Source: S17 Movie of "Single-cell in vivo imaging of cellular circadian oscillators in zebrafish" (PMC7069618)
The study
The authors made a transgenic zebrafish line, Tg(nr1d1:VNP), in which the promoter of the core clock gene nr1d1 drives VNP, a short-lived (destabilized), nucleus-targeted Venus fluorescent protein. They image live larvae by two-photon microscopy and follow single cells under different light conditions.

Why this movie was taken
It samples the pineal gland of one larva (LD fish 7), raised under 12 h light/12 h dark, every 2 h for one day starting at 5.0 days postfertilization, with ZT0 as lights-on. The larva was mounted in agarose, kept at about 28 °C in circulating water without anaesthesia during imaging, and viewed from the dorsal side. Green is VNP, reporting nr1d1 promoter activity. The file is a strip of 12 panels side by side, one image stack per time point, probably earliest at left (order not stated). Playback appears to step through depth in all panels together, so frames are probably not time. No labels, clock or scale bar are visible; depth step and scale are not given.

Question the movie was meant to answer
How does reporter signal in individual pineal cells compare across times of day and between cells?

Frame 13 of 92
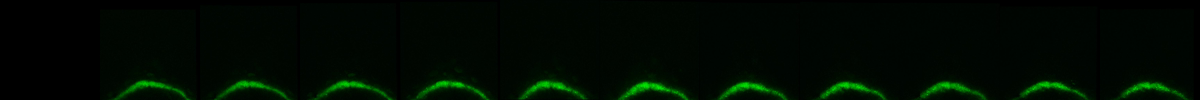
The zebrafish pineal gland is a small, light-sensitive clock organ under the skin and developing skull roof, at the dorsal midline of the forebrain. From other work, its photoreceptor-like cells detect light directly, carry their own circadian clocks and drive melatonin release at night. In each clock, CLOCK:BMAL1 activates Per and Cry, which feed back to repress it, and also nr1d1, whose product Rev-erbα represses bmal1 in a second loop. Because VNP is destabilized and nuclear, each nucleus should brighten and dim with recent nr1d1 promoter activity, after a lag for synthesis and Venus maturation. Sampling one larva every 2 h in LD asks whether individual pineal cells cycle, and whether they share phase and amplitude.

At this depth no bright pineal nuclei are in view yet. In eleven of the twelve time points the section cuts a thin, continuous arc, probably a covering layer of the domed head, which could be VNP, autofluorescence or both. Just outside it, faint, broad spots are resolved at several time points, such as the second and the fifth to seventh. They look like large, weakly expressing nuclei, perhaps of skin cells, so the space beyond the arc is not empty. The arc differs only modestly between time points, and this cannot be read as pineal rhythm. The leftmost time point lacks even background signal, so its stack does not reach this plane; it says nothing about its clocks.

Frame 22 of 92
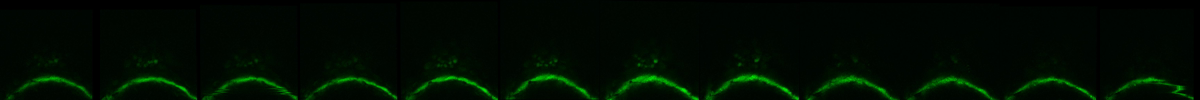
Cells with clear nr1d1 promoter activity now come into view: a loose cluster of small, discrete VNP spots sits just beyond the arc, with the size and separation expected of single nuclei. They are smaller and brighter than the broad, faint nuclei outside the arc and come into view beneath them. They are probably the first pineal cells, though depth alone does not identify them. The arc therefore lies deep to, or beside, other tissue and is unlikely to be the outermost skin. The leftmost time point now shows both arc and spots, confirming that it was blank only because its stack starts deeper.

The spots are clearest in the fifth to eighth time points, faint in the fourth and nearly lost in the last few. This could be an early sign of clock-driven nr1d1 transcription, with VNP turning over fast enough to reveal the low phase. However, the arc is also brightest around the seventh, and imperfect depth matching could hide nuclei. Spots within one cluster differ in brightness, so cells may differ in promoter activity or lie partly out of plane.

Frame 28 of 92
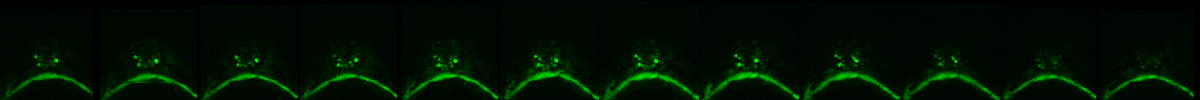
The section now enters a cluster of nr1d1-expressing cells, almost certainly pineal given their midline clustering beneath the surface. Compact VNP nuclei sharpen deeper in the stack and surround a darker centre. In other work, pineal photoreceptors face a central lumen, which this gap could be, although unlabelled or low-expressing cells would look the same.

Nuclei are now clear at the first ten time points, including the fourth and ninth, which I had called faint or nearly lost. Much of that apparent rhythm was therefore depth mismatch. Only the last two time points remain dim, consistent with low nr1d1 promoter activity if VNP has decayed, but they may simply lag in depth.

Differences between cells hold up better. In the sixth time point one nucleus outshines its neighbours throughout these planes, and a similarly placed bright nucleus recurs at several other times. This suggests a lasting difference in expression level between cells, probably on top of any shared cycle. Others, such as one on the opposite flank, brighten mainly as they come into focus.

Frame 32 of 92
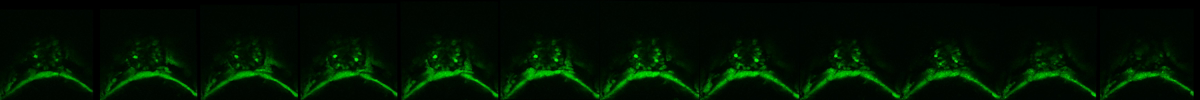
The section passes through the body of the pineal, where VNP-positive nuclei line both flanks of a central region with little signal. At the fifth time point, one nucleus dims and shrinks as the plane leaves it, another across the midline reaches its brightest, and a row of weaker nuclei appears farther from the arc. This is successive cells coming into plane, not promoters switching on. The arrangement fits photoreceptor-like cells around a lumen, though the dark centre could still hold low-expressing cells.

Diffuse, non-nuclear signal also widens from the arc along both sides of the gland. It is probably surrounding skin or connective tissue, perhaps autofluorescent, so I would not read it as clock output.

This flanking tissue offers a rough depth landmark. It begins to appear at the last two time points too, yet their nuclei stay dim. That weakens the depth-lag explanation and favours a real trough in nr1d1 promoter activity, although dimmer imaging remains possible.

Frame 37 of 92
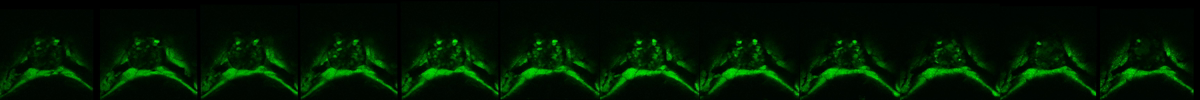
The section is leaving the shallower pineal cells and reaching another set farther from the arc. At many time points the bright mid-gland nuclei fade, while a pair at the far edge, one on each side of the midline, becomes the strongest VNP signal. The handover occurs at similar depths across the day, so it reflects cell position rather than promoters switching on.

The flanking tissue brightens steeply on both sides, most strikingly at the last time point. It has a mottled texture without clear round nuclei, so reporter expression and autofluorescence remain hard to separate.

With this landmark now strong, the last time point no longer seems to lag in depth or to be globally dim, yet most of its gland stays dark. This strengthens the case for low nr1d1 promoter activity there. But my statement that its nuclei stay dim was too broad: one far-edge nucleus is clearly visible. That cell may have a higher baseline or a different phase; a small tilt could also contribute.

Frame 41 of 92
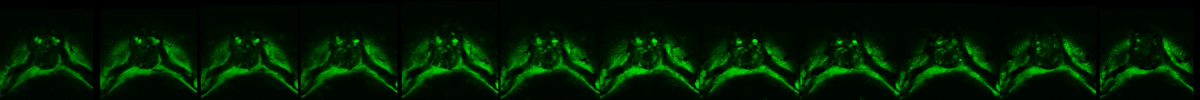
The deeper pineal cells still carry the strongest VNP. The far-edge pair stays bright through these planes at most time points, so each nucleus, with blur, spans several depth steps. At the first time point one member of the pair was already strong and its partner across the midline brightens only now. Surrounding tissue matches other time points closely, so this may be a small local tilt or unequal expression among neighbouring cells; it is not evidence of a phase difference.

Mid-gland nuclei remain scattered through the gland around the fifth to ninth time points, but are sparse in the first few and the last two. One of them has about a third of its mid-series contrast at the first three time points and a tenth or less at the last two, even when neighbouring planes are searched. Tissue landmarks agree in depth to within about two planes, so a shared daily rise and fall in nr1d1 promoter activity explains this better than depth. The far-edge nucleus I noted at the last time point is still visible, with another spot beside it.

Flanking tissue broadens and becomes mottled, separated from the arc by a dark gap. This makes my skin or connective-tissue reading less secure: it may be adjacent brain, and the signal could be VNP or autofluorescence.

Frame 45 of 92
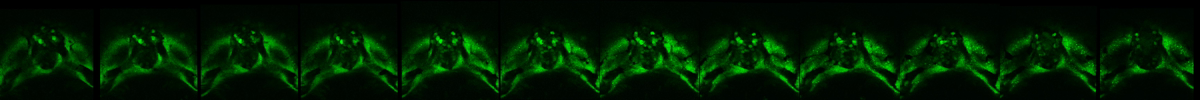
The section reaches still more nr1d1-expressing pineal cells at the edge farthest from the arc. At the seventh time point, the bright far-edge signal on one side resolves into at least two touching nuclei, while its counterpart across the midline holds steady and then dims. Two nuclei farther out brighten at the same time, one on each side. These are neighbouring cells passing through focus, so the far-edge "pair" I described was really two small groups, and my inference about how many depth steps one nucleus spans was too simple.

Mid-gland nuclei fade further, leaving the gland's centre dark. Because the far-edge cells remain bright at the early time points while the centre is nearly empty, cells probably differ in baseline or phase, not just in a shared rhythm. At the last two time points, a few weak far-edge nuclei are visible, so low nr1d1 promoter activity there is not complete silence.

The arc thins and breaks near the midline, consistent with sectioning through a curved layer.

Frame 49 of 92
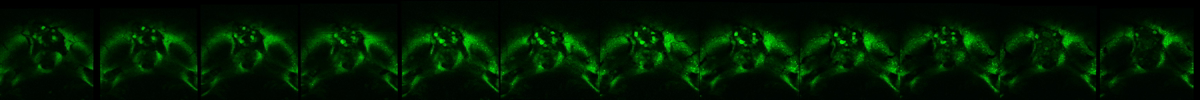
The pineal's strongest nr1d1-expressing cells remain gathered at the edge farthest from the arc, and at most time points their VNP nuclei change little through these planes. The group is still bright in the middle of the series, fewer nuclei stand out at the first time points, and the last two stay weak. At the eleventh, many faint nuclei are scattered across the gland, suggesting that low nr1d1 promoter activity is shared by many cells rather than confined to a few.

Behind the bright group, the dim centre now rounds into a separate compartment with a crescent-shaped rim, clearest at early time points. My lumen reading is therefore less secure; it may be a neighbouring chamber or poorly expressing tissue.

Fine spots appear within the flanking tissue, making nuclear VNP there more plausible, though autofluorescence is not excluded. A one-plane smear at the fourth time point, probably a twitch of the unanaesthetized larva, is not a reporter change.

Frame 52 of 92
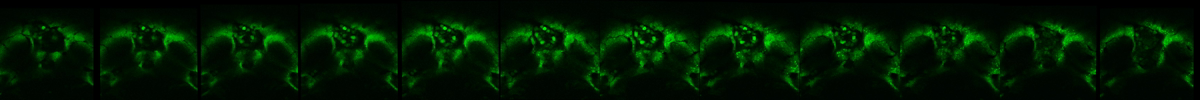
The section is moving past some pineal nuclei and deeper into others, so the strongest VNP becomes confined to a smaller group. At the first time point two large nuclei fade within about two planes and leave only small spots at the gland's edge, whereas several strong nuclei persist around the seventh to ninth. This fits higher nr1d1 promoter activity in mid-series, although unequal depth could contribute to the early loss. At the last two time points the gland shows only faint, scattered nuclei, which continues to favour a low phase.

Behind the bright group, the crescent-shaped rim breaks up and gives way to a midline patch of signal at many time points. The compartment therefore probably closes at this depth, as a small cavity or lobe would.

Flanking tissue narrows into curved bands around widening dark interiors, perhaps the surface layers of brain lobes. Many of its fine spots vanish within a plane or two, so they are small objects; nuclear VNP there remains unproven.

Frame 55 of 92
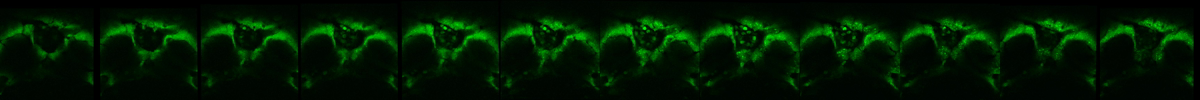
The plane is leaving the strongly nr1d1-expressing pineal cells at the early time points while still cutting through them in mid-series. At the first two, the last VNP spots fade and leave a rounded dark gland bordered by brighter tissue; the third follows, whereas the fifth to ninth keep several bright nuclei. The gland keeps nearly the same outline at all these times, and landmark tissue agrees to within about two planes, so general depth drift explains only part of the loss. Lower promoter activity in these deep cells early in the day is the better reading, though small local shifts could add to it. At the last time point, the elongated midline compartment persists after others have lost it, but the flanking tissue is not late. This is a local lag, perhaps from tilt or changed tissue shape. Its nuclei have stayed weak across many planes, so a trough remains plausible.

The flanking tissue proves to be layered. At the seventh time point an inner layer, separated by a thin dark seam, fades within about two planes while the outer layer brightens. The inner layer is probably a shallow cap over a brain lobe with little signal inside. Because the lobes flank the pineal and lie in front of the arc, they are probably the habenulae, whose dorsal nuclei develop beside the pineal complex (PMC3827927).

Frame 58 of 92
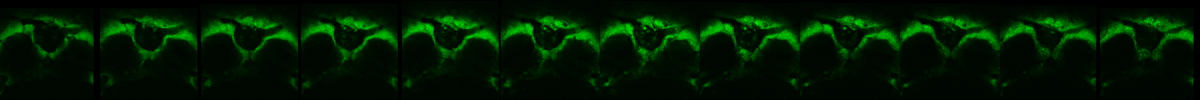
The section is running out of strongly nr1d1-expressing pineal cells in mid-series too. At the seventh to ninth time points, bright VNP nuclei dim over about three planes, leaving a mostly dark gland with a few weak nuclei, largely toward its front, the side opposite the original arc. Flanking tissue stays bright at the same depth, so general signal loss is unlikely; the plane has probably reached the gland's deep margin, its lumen or poorly expressing cells. The early time points emptied several planes sooner although their tissue landmarks are offset by only about one or two planes, so lower promoter activity early in the day probably contributes. At the last time point the midline compartment finally closes, a delay confined to the midline rather than shared by the whole stack.

At the ninth time point, the flanking tissue's inner layer fades beneath its seam, supporting a shallow cap over a lobe. One compact spot in the outer band persists across these planes, unlike the earlier fleeting specks, making a VNP-positive nucleus outside the pineal more plausible.

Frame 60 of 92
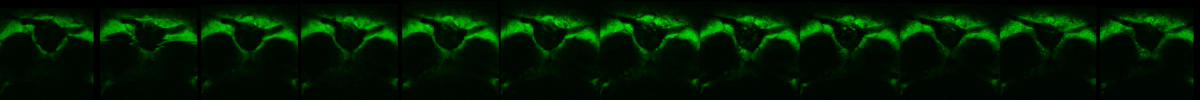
The section is losing the last clearly nr1d1-expressing cells at the seventh time point. A compact VNP nucleus at the gland's front edge dims sharply in one plane and is almost gone in the next, while its fainter neighbours fade with it. The adjacent tissue stays bright, so this is a nucleus leaving focus, not its promoter shutting off. A few spots persist at the eighth and ninth. Tissue landmarks there are not later in depth than at the seventh, so a simple stack offset does not explain this; brighter nuclei or a small local shift could, and it is weak evidence for a later phase.

What remains is a dark, wedge-shaped space edged by a thin, beaded band continuous with the flanking tissue on both sides, while the midline patch at its tip weakens. Its outline continues that of the gland, so it is probably the gland's deep, poorly expressing end, although a cavity is possible. The beads could be VNP nuclei in a lining, though autofluorescence would look similar.

At the second time point, a jagged one-plane shear is probably another twitch.

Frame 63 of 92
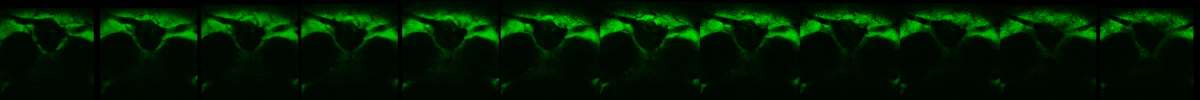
The section now loses the last obvious nr1d1-expressing cell at the eighth time point, completing the mid-series emptying. Its VNP nucleus at the front edge of the wedge holds steady for a plane, then dims abruptly just as the tissue in front of it changes shape, and only a trace remains. That coincidence fits a cell leaving focus. Its loss a few planes after the seventh's cannot by itself show a later phase.

Very faint spots in the wedge's interior fade too. They suggest that weakly expressing cells, or blur from nuclei above, lie there, so a purely fluid-filled cavity is unlikely.

The midline patch at the wedge's tip nearly disappears and its bordering band thins, more on one side. Some beads persist as elongated segments rather than round nuclei, most clearly at the first time point, which favours a lining sheet cut edge-on. With almost no bright pineal nuclei in view at any time of day, these planes say little about the rhythm.

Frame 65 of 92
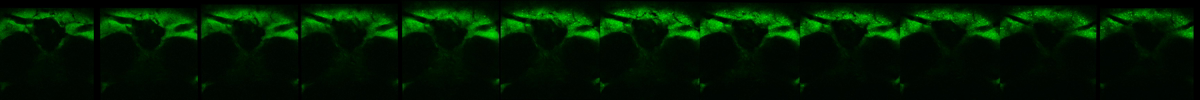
The section has passed below the brightly nr1d1-expressing pineal cells at every time point. Only weak compact spots remain inside the wedge, including one near the midline at the first time point, which suggests dimly expressing cells rather than open fluid. The plane is now losing the lining of the wedge. At the seventh time point, the band descending from the flanking tissue fades progressively over two planes, and a compact bright piece at its inner end shrinks. The beads still visible at the first time point dim together with their band, which suits a continuous sheet leaving focus better than separate nuclei changing expression.

The flanking block at the seventh time point shifts from nearly uniform signal to a mottled texture with dark gaps, while its border with the dark lobe recedes. It is probably a packed cell layer cut at a new level. Because VNP is nuclear, such diffuse signal suggests crowded, blurred nuclei or autofluorescence. Small bright spots sharpen across the dark cleft, in the tissue in front of the gland, so a few cells there may express the reporter.

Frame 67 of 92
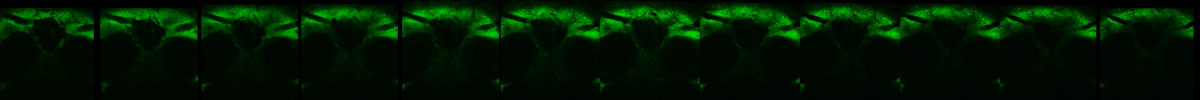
No brightly nr1d1-expressing pineal cells return; the section is moving deeper through the tissue around the wedge. At the eighth time point, the flanking layer loses signal first on the side facing the dark lobe, leaving a narrowing strip along the cleft, and the compact piece at its inner end fades over two planes. This fits a sloping layer leaving focus, not falling promoter activity. A thin strand still bridges the cleft to the tissue in front of the gland, so the two may be joined by connective tissue or a membrane.

The wedge's lining thins to a short, elongated segment, again more like a sheet cut edge-on than a nucleus. A weak compact spot inside the wedge, near the midline, is visible at several time points, including the first, second, seventh and eighth. It supports tissue there rather than only fluid and may be a dimly expressing cell.

Non-pineal tissue also looks brighter in mid-series than at the first and last time points. That could be a shared VNP rhythm, but its steep change with depth makes these planes a poor test.

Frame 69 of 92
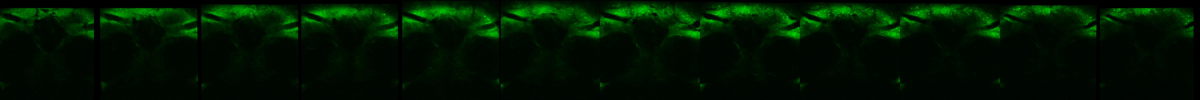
No pineal nuclei with strong nr1d1 expression return at any time point, so these planes add nothing on the pineal rhythm. The section is instead leaving the tissue around the wedge, from the midline outward. At the second time point, a broad bridge joining the flanking layer to the tissue in front of the gland dims over two planes, while both layers stay bright farther to the side. VNP decay or a promoter change would not follow this order with depth; a dome-shaped layer cut progressively lower would. Stronger light loss beneath the midline tissue could add to it.

The bridge is broader than the strand I noted at the eighth time point, so the cleft probably closes toward the midline through continuous tissue rather than being spanned only by a membrane. The outer part of the flanking layer forks around a small dark gap, suggesting two sheets. Its signal is smooth, without round nuclei, so autofluorescence remains as plausible as VNP. The wedge's lining fades to a faint haze, as expected for a sheet leaving focus.

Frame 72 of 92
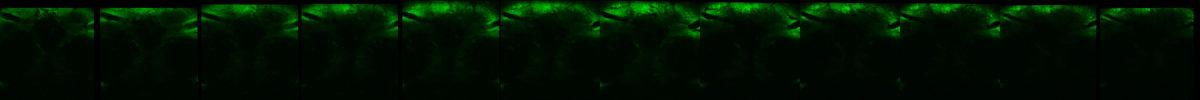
The deep tissue beside the wedge shows depth and head tilt here, not clock output; no strongly nr1d1-expressing pineal nuclei return at any time point. At the ninth, the flanking layer on one side loses its broad part facing the dark lobe mostly within one plane. A thin strip along the cleft remains, then shortens toward the outside. This repeats the sequence I saw at the eighth, so the same sloping layer is probably being cut again. At the eighth, the opposite flank keeps a bright block that only narrows and dims slowly, which suggests a slightly rolled head or left-right asymmetry in the layer rather than unequal promoter activity.

Behind the wedge, a weak, diffuse midline signal separates into a symmetrical pair of pale regions between the two dark lobes, clearest around the second to eighth time points. No nuclei are resolved in them, so they may be deeper brain with low VNP, autofluorescence or scattered light.

The cleft keeps its width and sharp edges as the tissue beside it fades, so it is probably a real anatomical gap. Several compact spots in the tissue in front of the gland at the eighth last for planes before weakening, which makes scattered VNP nuclei there more plausible, though still unproven.

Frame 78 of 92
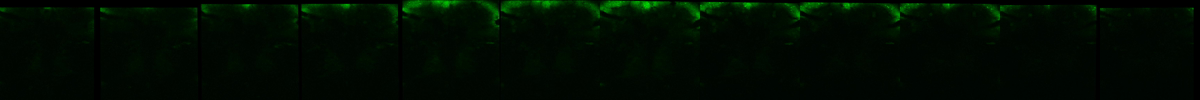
The section keeps sinking beneath the pineal, and no strongly nr1d1-expressing pineal nuclei return at any time point, so these planes still say nothing about the gland's rhythm. At the second and third time points, the tissue on both sides of the cleft fades steadily and survives longest at its outer ends, while the cleft stays in place. This continues the midline-to-outside loss expected when sloping layers leave focus.

The tissue in front of the gland narrows to a rim, with a compact midline patch persisting at many time points that is too blurred to call VNP nuclei. Beside it, small round spots begin to emerge on both sides of the midline, most clearly at the fourth, sixth and eighth time points, and could be a deeper set of VNP-positive nuclei.

A small, elongated spot emerges beside one dark lobe and recurs in nearly the same place at most time points. It is therefore a real structure, perhaps a flattened nucleus or vessel-associated cell, though autofluorescence is possible. It appears at the fourth and sixth time points about two planes before the eighth and ninth, which fits a small depth offset.

Non-pineal tissue remains brightest in mid-series, but offset and light loss still confound any rhythm.

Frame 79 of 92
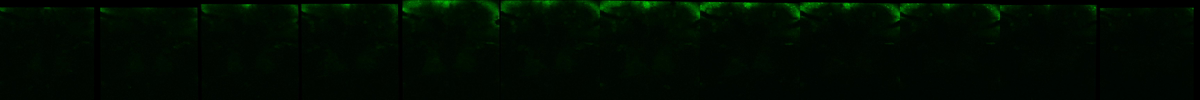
These planes still lie beneath the pineal: no strongly nr1d1-expressing pineal nuclei return at any time point, so the gland's rhythm is not being tested. At the seventh time point, the tissue in front of the gland dims slightly as the cleft holds its place. A short strand running from the cleft into the dark lobe becomes clearer, and a couple of compact spots sharpen across the cleft. The strand keeps its position, so it is a real structure entering focus, perhaps a vessel or a membrane fold, rather than a promoter switching on. The spots could be VNP nuclei, but one plane cannot show that.

The paired pale regions between the dark lobes persist, one on each side of the midline, at most time points, so this is brain tissue with little fluorescence. It could be low VNP expression, autofluorescence or scattered light. Above background it is about four times weaker at the last time point than at the seventh, but offset and light loss still prevent a clock reading.

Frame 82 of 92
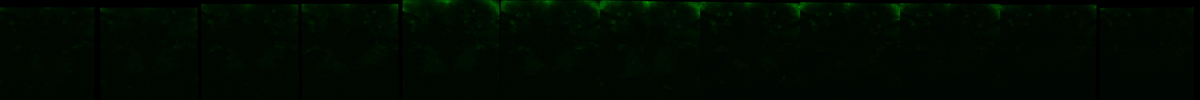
Scattered cells outside the pineal now look like the best candidates for nr1d1 expression, although no strongly expressing pineal nuclei return. At the eighth time point, compact, round spots in the tissue in front of the gland sharpen and hold their positions over these planes. Similar spots form a loose group on each side of the midline at many time points, including early ones such as the second and fourth. Their size, shape, persistence and paired arrangement fit VNP nuclei in two halves of the forebrain better than the single-plane evidence I had before, though autofluorescent cells remain possible.

Below the cleft, one spot fades while neighbouring ones join or separate, as expected when the plane crosses packed cells. Beside one dark lobe a small spot opens into an arch around a darker interior, probably a curved vessel wall or membrane cut progressively deeper. The compact, elongated spot beside the opposite lobe fades without opening, so a flattened nucleus remains possible there.

The paired, weakly fluorescent brain regions beside the midline change little in shape. They look stronger in mid-series than at the last time points, but unequal depth and light loss still prevent a rhythm reading.

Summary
In each pineal clock cell, CLOCK:BMAL1 drives nr1d1, whose product represses bmal1. Short-lived nuclear VNP follows this promoter with a lag. Frames step through depth and panels sample 2-h intervals, so nuclei brightening or fading between frames are entering or leaving focus.

The plane crosses an arc of superficial tissue with a few broad, faint nuclei outside it (frame 13), meets the first probable pineal nuclei (22), and passes through a bilateral cluster around a dim center (28-52). Strong nuclei disappear first at early time points (about 55), then in mid-series (58-63). Below lie a poorly expressing wedge, layered flanking tissue around paired dark lobes, probably habenulae, and weakly fluorescent brain (65-82). Paired groups of small round spots appear in front of the gland at the end, without strongly expressing pineal nuclei.

If the earliest panel is at left, most of 40 nucleus-like spots followed across panels are strongest about 8-16 h after the first sample. Their median contrast is about two thirds of each spot's maximum at first, over nine tenths at 12-14 h, and below six tenths at 22 h. This suggests a daily rise and fall in promoter activity. Exact ZTs are not assigned, because panel times are not labelled.

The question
Partly answered. A shared rhythm is likely: 33 of 40 followed spots peak in the fifth to ninth time points. Tissue landmarks agree in depth to within about two planes in most of the gland, so depth mismatch does not explain the whole pattern. A second LD larva sampled the same way also peaks mid-series, most often at the fifth time point.

Cells differ strongly in amplitude. At the last time point, spots keep from about a tenth to nearly nine tenths of their maximum. In the far-edge pair (37-41), one nucleus keeps over half its contrast while its partner across the midline falls below a fifth. A mid-gland nucleus has about a third of its peak early and a tenth or less at the end. A uniform change in imaging brightness could not do this.

Limits remain. The arc also varies by about a quarter, so some common change may be imaging. The brightest nuclei are near the display ceiling, which can hide their daily change. Spots appear a few planes apart at the gland's upper surface, and the midline lags locally at the last time point. Precise phases cannot be assigned, and one day in LD cannot separate clock control from direct light responses.

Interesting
1. Far-edge cells keep strong VNP when central cells are weak (37-49), and even neighbouring or mirror-image cells end the day at different levels. They may be subtypes with a higher baseline, a different phase or a different amplitude. Fairly sure of the difference, unsure of its cause. Test: track registered nuclei with a constant nuclear marker and photoreceptor-subtype reporters, under LD and constant darkness.

2. At the eleventh time point many faint nuclei remain (49), so the trough may be shared, incomplete repression rather than silence. Residual VNP could look the same. Low to moderate confidence. Test: measure VNP decay and nascent nr1d1 transcripts by in situ hybridization.

3. Compact, persistent spots lie outside the pineal (58, 72), forming paired groups in front of it at depth (78-82), and surrounding tissue looks brighter in mid-series (67). Other brain or surface cells may express nr1d1 rhythmically. Spots as VNP nuclei: moderate confidence; rhythm: low, given light loss and possible imaging changes. Test: image nontransgenic siblings for autofluorescence, add nuclear and cell-type markers, and quantify registered volumes.

